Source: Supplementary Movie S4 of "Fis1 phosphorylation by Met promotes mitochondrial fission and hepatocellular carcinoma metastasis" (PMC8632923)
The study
The authors work with cultured human hepatocellular carcinoma cells and ask whether the receptor tyrosine kinase Met, whose ligand is HGF, has any connection with mitochondria, the outer mitochondrial membrane protein Fis1, and cell movement.

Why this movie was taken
It is one of four matched live recordings (S4 to S7) of Huh7 cells in which Fis1 was knocked out and then a plasmid was added back. This one has the empty vector, so no Fis1 is restored; the others carry wild-type Fis1 or Fis1 with a point mutation at tyrosine 38 (Y38E or Y38F). Single greyscale panel; the bright signal is labelled mitochondria. The methods describe mitochondria marked with a fluorescent protein (mCherry in Huh7 cells), but the label in this file is not stated. The methods give a 100x oil objective and, for fission recordings, 7 slices over 3 µm every 15 s, 200 times; this file has only 37 frames, so its frame interval is uncertain. No clock or scale bar is visible.

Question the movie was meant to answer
What do the mitochondria look like in cells without Fis1, and how often do they divide over time?

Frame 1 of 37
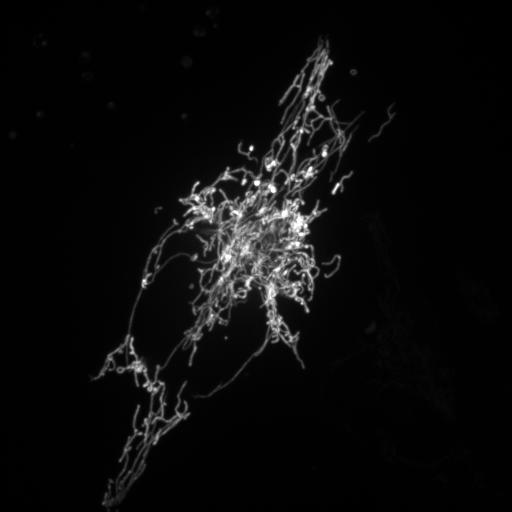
This Huh7 liver cancer cell keeps its mitochondria mostly as long, branched tubules, as expected if fusion outpaces division, though one frame shows shape and not rates. In mammalian cells generally, mitofusins and OPA1 fuse the membranes. Division depends on the dynamin Drp1, which assembles on the outer membrane and constricts the tubule, often where the ER wraps it. Drp1 is recruited mainly by Mff and MiD49/51. Fis1's role is debated: it may recruit Drp1, restrain fusion or act in stress-linked division. Here Fis1 is absent and only empty vector was added, so the cell is the baseline for asking what wild-type Fis1 or the tyrosine 38 mutants restore.

The tubules crowd into a dense tangle in the cell's thick middle and extend as near-parallel bundles into two opposite arms, probably along microtubules, which are not labelled. Very long, thin single tubules link the central mass to outlying clusters. A few short rods, hooks and rings lie apart, so the population is not one continuous network. Bright, rounded spots among the tubules could be swollen mitochondria, clumps or overlapping tubules summed through depth. In the tangle, crossings cannot be told from junctions, so divisions will be countable mainly in the sparse arms.

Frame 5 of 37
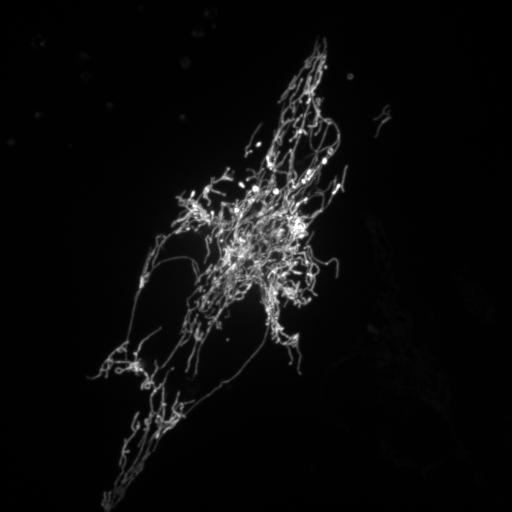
The Fis1-knockout mitochondria are actively remodelling, and in the sparse areas making contacts is easier to see than dividing. The thin tubule from the short lower leg, whose tip was free at first, extends to the lower arm's cluster and stays joined to it. A detached hook beside the central mass gains a link to it by frame 3 and keeps it. Motor-driven pulling along microtubules probably brings the tips together, and mitofusins and OPA1 could then fuse them. Without evidence of matrix mixing, though, these may be only contacts.

Division has not clearly stopped, but its candidates are brief. In frame 4, short pieces lie off the mass's lower edge where a longer tubule end lay, yet by frame 5 neither is separate. The isolated mitochondrion beside the upper arm likewise shows its lower tip cut off by a narrow gap in frame 3 and none in frame 4. Quick rejoining or thin necks out of focus would both look like this. If any were real, Drp1 recruited through Mff or MiD49/51 could have made them without Fis1. Several bright round bodies above the mass persist while neighbouring tubules rearrange, making swollen mitochondria or compact clumps likelier there than chance overlaps.

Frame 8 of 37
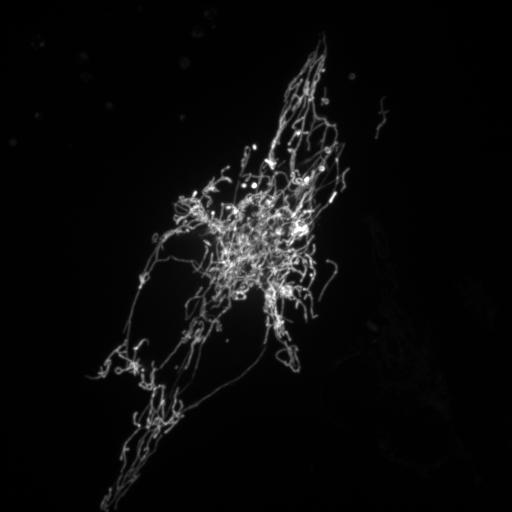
The Fis1-knockout cell now gives its clearest candidate division so far. The hook beside the central mass keeps its link through frame 7, lengthening and straightening, then lies free in frame 8 as a long curved tubule with a clear gap. Drp1 recruited through Mff or MiD49/51 could have cut the link, perhaps helped by motor-driven tension. But this link formed only a few frames ago, so a transient contact may simply have let go, and a thin neck out of focus is also possible.

Contacts elsewhere also open and close. The fine tubule from the side arm, which already spanned the gap to the mass, still touches it in frame 6. In frame 7 its forked end hangs free, and in frame 8 it meets the mass again at a different point, so this is release and renewed contact, not a first joining. In the short lower leg, free ends curl into an apparently closed loop, perhaps by tip fusion or just overlap. The long bridge to the lower arm stays intact throughout. Remodelling without Fis1 therefore remains brisk, while the piece released is long, so the network stays tubular rather than fragmenting.

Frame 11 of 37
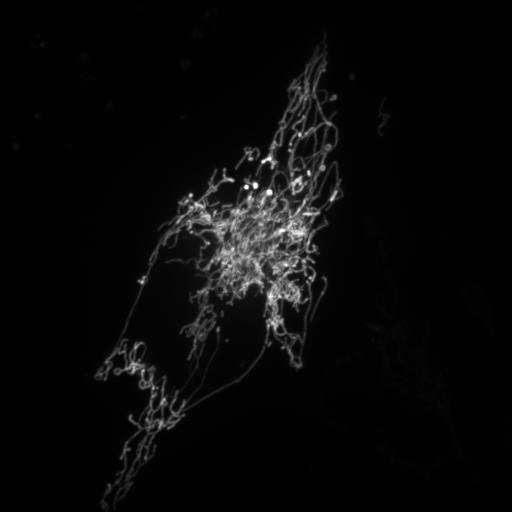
The Fis1-knockout network keeps exchanging tubules, and the fine strand between side arm and mass now lets go at its arm end. It still joins both in frame 9. By frames 10 and 11 its arm end is free, with a clear gap, while its mass end stays attached. Because it had bridged the two for most of the recording, with one brief release at the mass, the new step is the loss of the arm junction. Drp1-driven division there would leave membrane from the bridge with the mass, though slipping out of focus or a broken contact remains possible.

Frame 8's strongest candidate division now looks weaker: the released hook seems to touch the mass again in frame 9 and lies free in frame 11, which suits brief, reversible contact better. Nearby, a tubule reaches from the mass's edge across to the short leg by frame 10 and joins its tip region. Strands toward the lower arm thin out and rearrange, but the long bridge and the bright round bodies persist. Remodelling still leaves mostly long tubules.

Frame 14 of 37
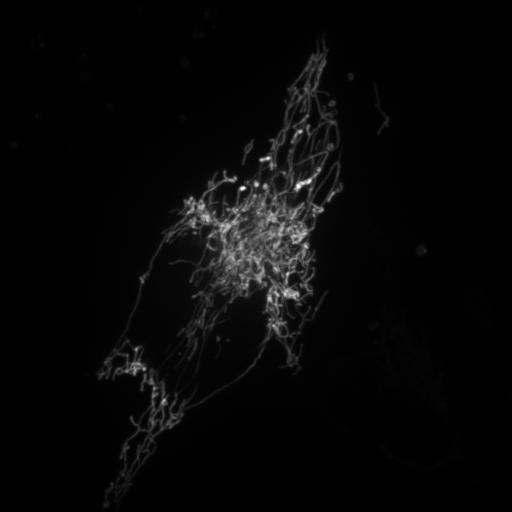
The Fis1-knockout cell stretches mitochondria out while still exchanging connections. The compact cluster below the mass, facing the lower arm, loosens through frames 12 and 13 into thin, near-parallel tubules. Only about three tubules cross the gap at that stage, and about five by frame 14. The isolated mitochondrion beside the upper arm, coiled until now, draws out one end abruptly at frame 14 without visibly breaking. Motor pulling along microtubules is the likely cause, and here the pull alone did not cut the tubule.

Beside the mass, the free hook moves down and by frame 14 appears joined to a strand running to the short leg, while that strand's former link up to the mass is no longer visible. This could be another exchange by fusion and Drp1-driven division, or merely crossing and let-go. The leg's apparently closed tip has also opened into loose ends, favouring overlap or a division there.

The bright bodies shift and some dim. Specks outside the cell dim too, and the whole field has lost about a third of its brightness since frame 1, so focus probably explains much of this and could hide faint tubules. The long bridge persists, and no wave of fragmentation appears.

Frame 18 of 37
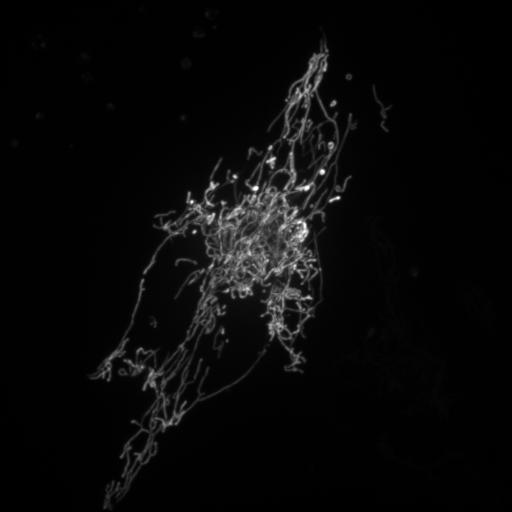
The Fis1-knockout cell now shows several candidate divisions close together, the strongest hint so far that its mitochondria can still be cut. The long tubule running from the side arm to the outlying cluster narrows beside its old knot, and a gap appears there by frame 18. The fine tubule on the same flank of the mass stays linked through frame 17, then lies free as a short curved rod. The long bridge to the lower arm thins into dots near the short leg, so its continuity is now doubtful. Drp1 recruited through Mff or MiD49/51 could do this without Fis1, but focus sharpens in frames 17 and 18, which may simply expose gaps or hide thin necks.

Extension continues: tubules now span from the mass to the lower arm, and the former hook's strand reaches up along the mass's flank as a thin thread, probably motor-drawn. Most mitochondria remain long, so any cutting is local, not wholesale fragmentation.

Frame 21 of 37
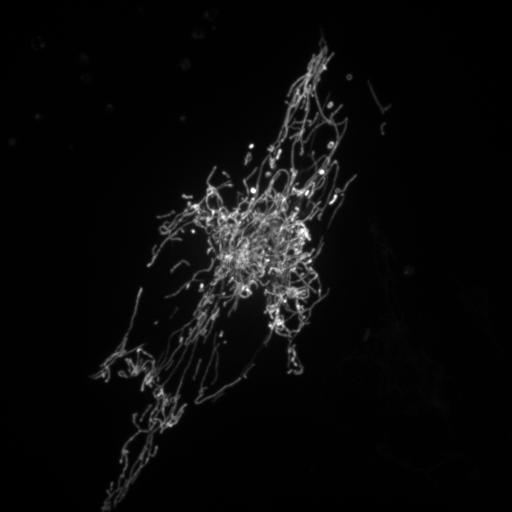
The Fis1-knockout cell can still sever mitochondria, and this interval gives the firmest case yet. The gap in the tubule between the side arm and its outlying cluster, barely open in frame 18, is several times wider by frames 20 and 21, with both new ends drawn apart. That favours a real cut over a focus effect. Drp1 recruited through Mff or MiD49/51 probably made it, with tension separating the ends, although Drp1 is not visible.

The isolated mitochondrion, far from any overlap, also sheds a short piece from its end, clearly apart from frame 19. This is notable because in other cells divisions near tips have been linked to Fis1 (PMC13486221). The thread along the mass's flank breaks by frame 20, leaving one part toward the upper arm and another by the short leg.

The long bridge changes partner. Through frame 20 it reaches the lower arm's cluster and also carries a side branch. By frame 21 the cluster end has let go and the bridge bends sharply into a strand running up toward the mass, while a faint thread still leads to the leg. A cut or a released contact at the cluster could both do this. Most mitochondria remain long.

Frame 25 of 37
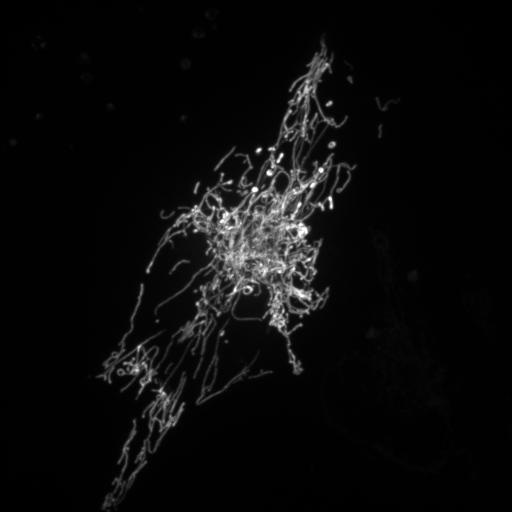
The Fis1-knockout cell goes on producing separate mitochondrial pieces while drawing out new long tubules, so division and extension run together. Above the mass, a branched tubule extends in frames 22 and 23, and by frame 24 separate rods lie there. Beside the side arm, a former loop becomes a free hook. Both are candidate Drp1-driven cuts, although overlapping tubules pulling apart could look the same. The piece shed by the isolated mitochondrion stays separate through frame 25, which strengthens that division. The side-arm gap also stays open, but its ends drift closer, so the separation is not steadily widening.

The long bridge loses its remaining link to the leg by frame 24. A thin tubule then reaches from the leg's tip toward it, and by frame 25 a piece lies free near the bridge's end, perhaps another handover. A fine tubule also loops out from the mass's lower edge to the leg by frame 25, probably motor-drawn; fusion there is unproven. The tubules remain mostly long.

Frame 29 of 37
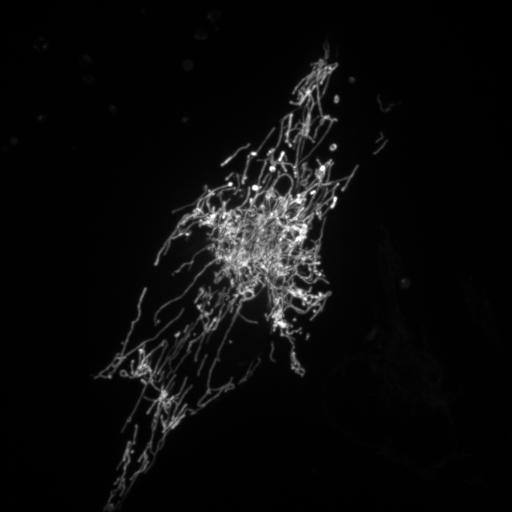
The Fis1-knockout cell keeps trading connections in both directions. The loop reaching from the mass's lower edge to the short leg still meets it in frame 26, then ends short of it from frame 27 and withdraws toward the mass. That suits a brief tether releasing under tension better than stable fusion, though division at the tip is possible. Beside the leg, a side branch gives way to small separate pieces by frames 28 and 29, a candidate Drp1-driven division. The side-arm gap reopens, more than doubling in length between frames 26 and 29.

Extension and joining are also apparent. A straight tubule grows out of the outlying cluster toward the mass, probably motor-drawn along a microtubule. Above the mass, a short bright rod lines up with a longer, dimmer one and appears joined end to end in frame 29. The bright part is still about twice as bright as the rest, so the matrices have not visibly mixed and this may be only docking. A tubule reaching out from the mass meets the curved rod freed in frame 18. Beside the isolated mitochondrion, a second rod, probably from the upper arm's flank, settles next to the shed piece. Such rejoining could help keep the mitochondria long despite local cuts.

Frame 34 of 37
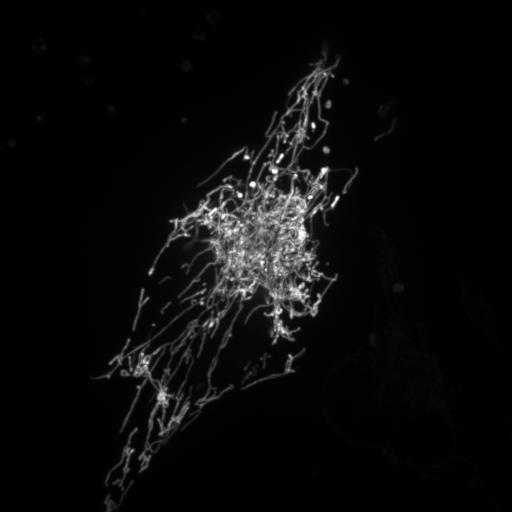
The Fis1-knockout cell separates a whole mitochondrial cluster from its central mass. The short leg's terminal cluster hangs by a thin strand at frame 29, shows a small gap in frame 30 and stands well clear from frame 31. In frame 33 it sends a tubule sideways, and by frame 34 this nearly meets the remnant of the old long bridge. Drp1-driven division, recruited without Fis1, could have released the cluster; motors probably draw out the new tubule. That remnant is still tied to the mass by a long strand, while short, crumpled pieces lie between it and the leg.

Beside the side-arm gap, the outer rod has parted from the outlying cluster by frame 32, leaving a free forked piece, so this tubule has probably been cut twice. The cluster is not isolated, however: the straight tubule it sent out reaches the mass by frame 33 and appears joined.

Above the mass, the docked pair folds in frame 30, and a long tubule lies there from frame 31. One half of it is still about twice as bright as the other, so content mixing is not shown, and its identity through the folding is uncertain. Along the upper arm's outer side, earlier long curved tubules have gone by frame 33, leaving separate oval bodies, so local loss of tubules accompanies the otherwise tubular network.

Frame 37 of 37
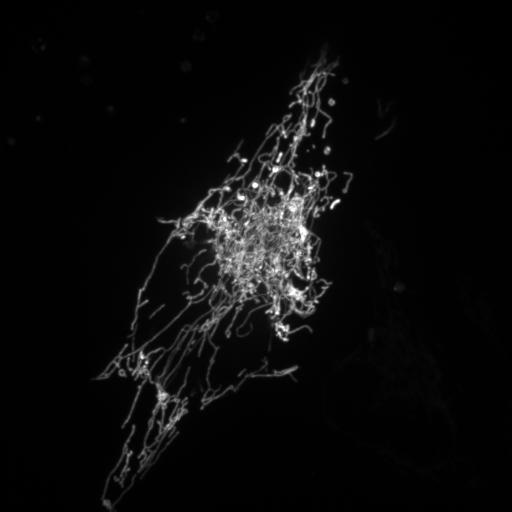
The Fis1-knockout cell ends by apparently rejoining mitochondria it had separated. The side-arm tubule, cut around frame 18, extends to meet the outer rod in frame 35 and stays continuous. In frame 37 a faint thread also runs from beside the rod's end into the outlying cluster. It meets a different part of the cluster, while the stub the rod parted from remains free, so this is a new contact seen only once, not clear repair. The detached leg cluster bends and partly withdraws its tubule in frames 35 and 36, then appears linked by frame 37 to the remnant of the old bridge. That remnant hangs from the mass by a long strand and is separated from the lower arm by a gap, so the cluster regains a route to the mass by a new path. Motors probably align the tips and mitofusins and OPA1 could fuse them, though matrix mixing is unproven.

Above the mass, the long tubule shortens and folds against a bright oval body that was already there as a separate object, so its bright end is probably contact with that neighbour.

Overall, this cell without Fis1 keeps mostly long mitochondria that still appear to divide locally, probably through Drp1 recruited by Mff or MiD49/51, with rejoining offsetting cuts. Loss of a Fis1 brake on fusion (PMC6463211) could also favour length. Whether division is slowed needs matched cells and a known frame interval.

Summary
In this Fis1-knockout Huh7 cell, the mitochondria stay mostly long and branched while their connections keep changing. Times are frame numbers because the interval is uncertain. In mammalian cells generally, mitofusins and OPA1 fuse mitochondria, Drp1 divides them, and motors pull them along microtubules; none of these is labelled here. Through frame 14, tubules extend from the dense central mass, and contacts form and release. The whole field dims to about 60% by frame 16 and recovers, which points to focus and limits what faint gaps mean then. The side-arm tubule shows a gap from frame 18 to frame 34. An isolated mitochondrion has shed a short piece by frame 19. The long bridge leaves the lower arm's cluster by frame 21 but keeps a strand to the mass. Tubules crossing between mass and lower arm rise from about three in frame 1 to about eight or more by frames 22 to 26, then stay near that level. The short leg's terminal cluster parts from the mass by frame 30 and appears linked to the bridge remnant, not the lower arm, by frame 37. The side-arm tubule meets its outer rod again from frame 35. Local cutting and apparent rejoining together probably keep the population tubular.

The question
Partly. The first half is answered clearly for one cell: without Fis1, the mitochondria are mainly long tubules, with some short rods and round bodies, from frame 1 to frame 37. This cannot be credited to Fis1 loss from these recordings alone, because the cell given wild-type Fis1 back also looks mainly tubular. Division still appears to occur. The firmest cases are the side-arm gap (frames 18 to 34), the piece shed by the isolated mitochondrion (from frame 19) and the leg cluster's release (by frame 30). Several others, including the hook that let go at frame 8, could be broken contacts or focus changes. How often they divide is not answered, because the central tangle hides events and the interval is unknown. The companion recordings differ in length (37 frames here, 120 with wild-type Fis1) and in how much changes from frame to frame, so counts per frame should not be compared directly.

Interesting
First, the isolated mitochondrion sheds its end although Fis1 is absent. In other cells, Fis1 has been linked to divisions near tips (PMC13486221), so another route may suffice here. I am fairly confident of the separation but not of its mechanism. Imaging Drp1, Mff and lysosomes, with Mff knockdown, would test this.

Second, the side-arm tubule parts and later spans the same gap. In HeLa cells and mouse fibroblasts, division followed by fusion is the commonest pairing of events (PMC3359327), and human Fis1 can restrain fusion (PMC6463211), so its loss might make rejoining easier. The gap is convincing; fusion is uncertain. A photoactivated matrix protein would show whether contents mix, and a microtubule label would reveal whether one track holds both pieces.

Third, bright round bodies and small rings persist above the mass and beside the upper arm while nearby tubules rearrange; one oval above the mass can be followed from frame 20 to frame 37. By frame 33 the upper arm's outer side has lost its long curved tubules and keeps separate ovals. They could be swollen, damaged or fusion-incompetent mitochondria, or strong accumulations of the marker. Membrane-potential dye, mitophagy markers and electron microscopy could distinguish these.

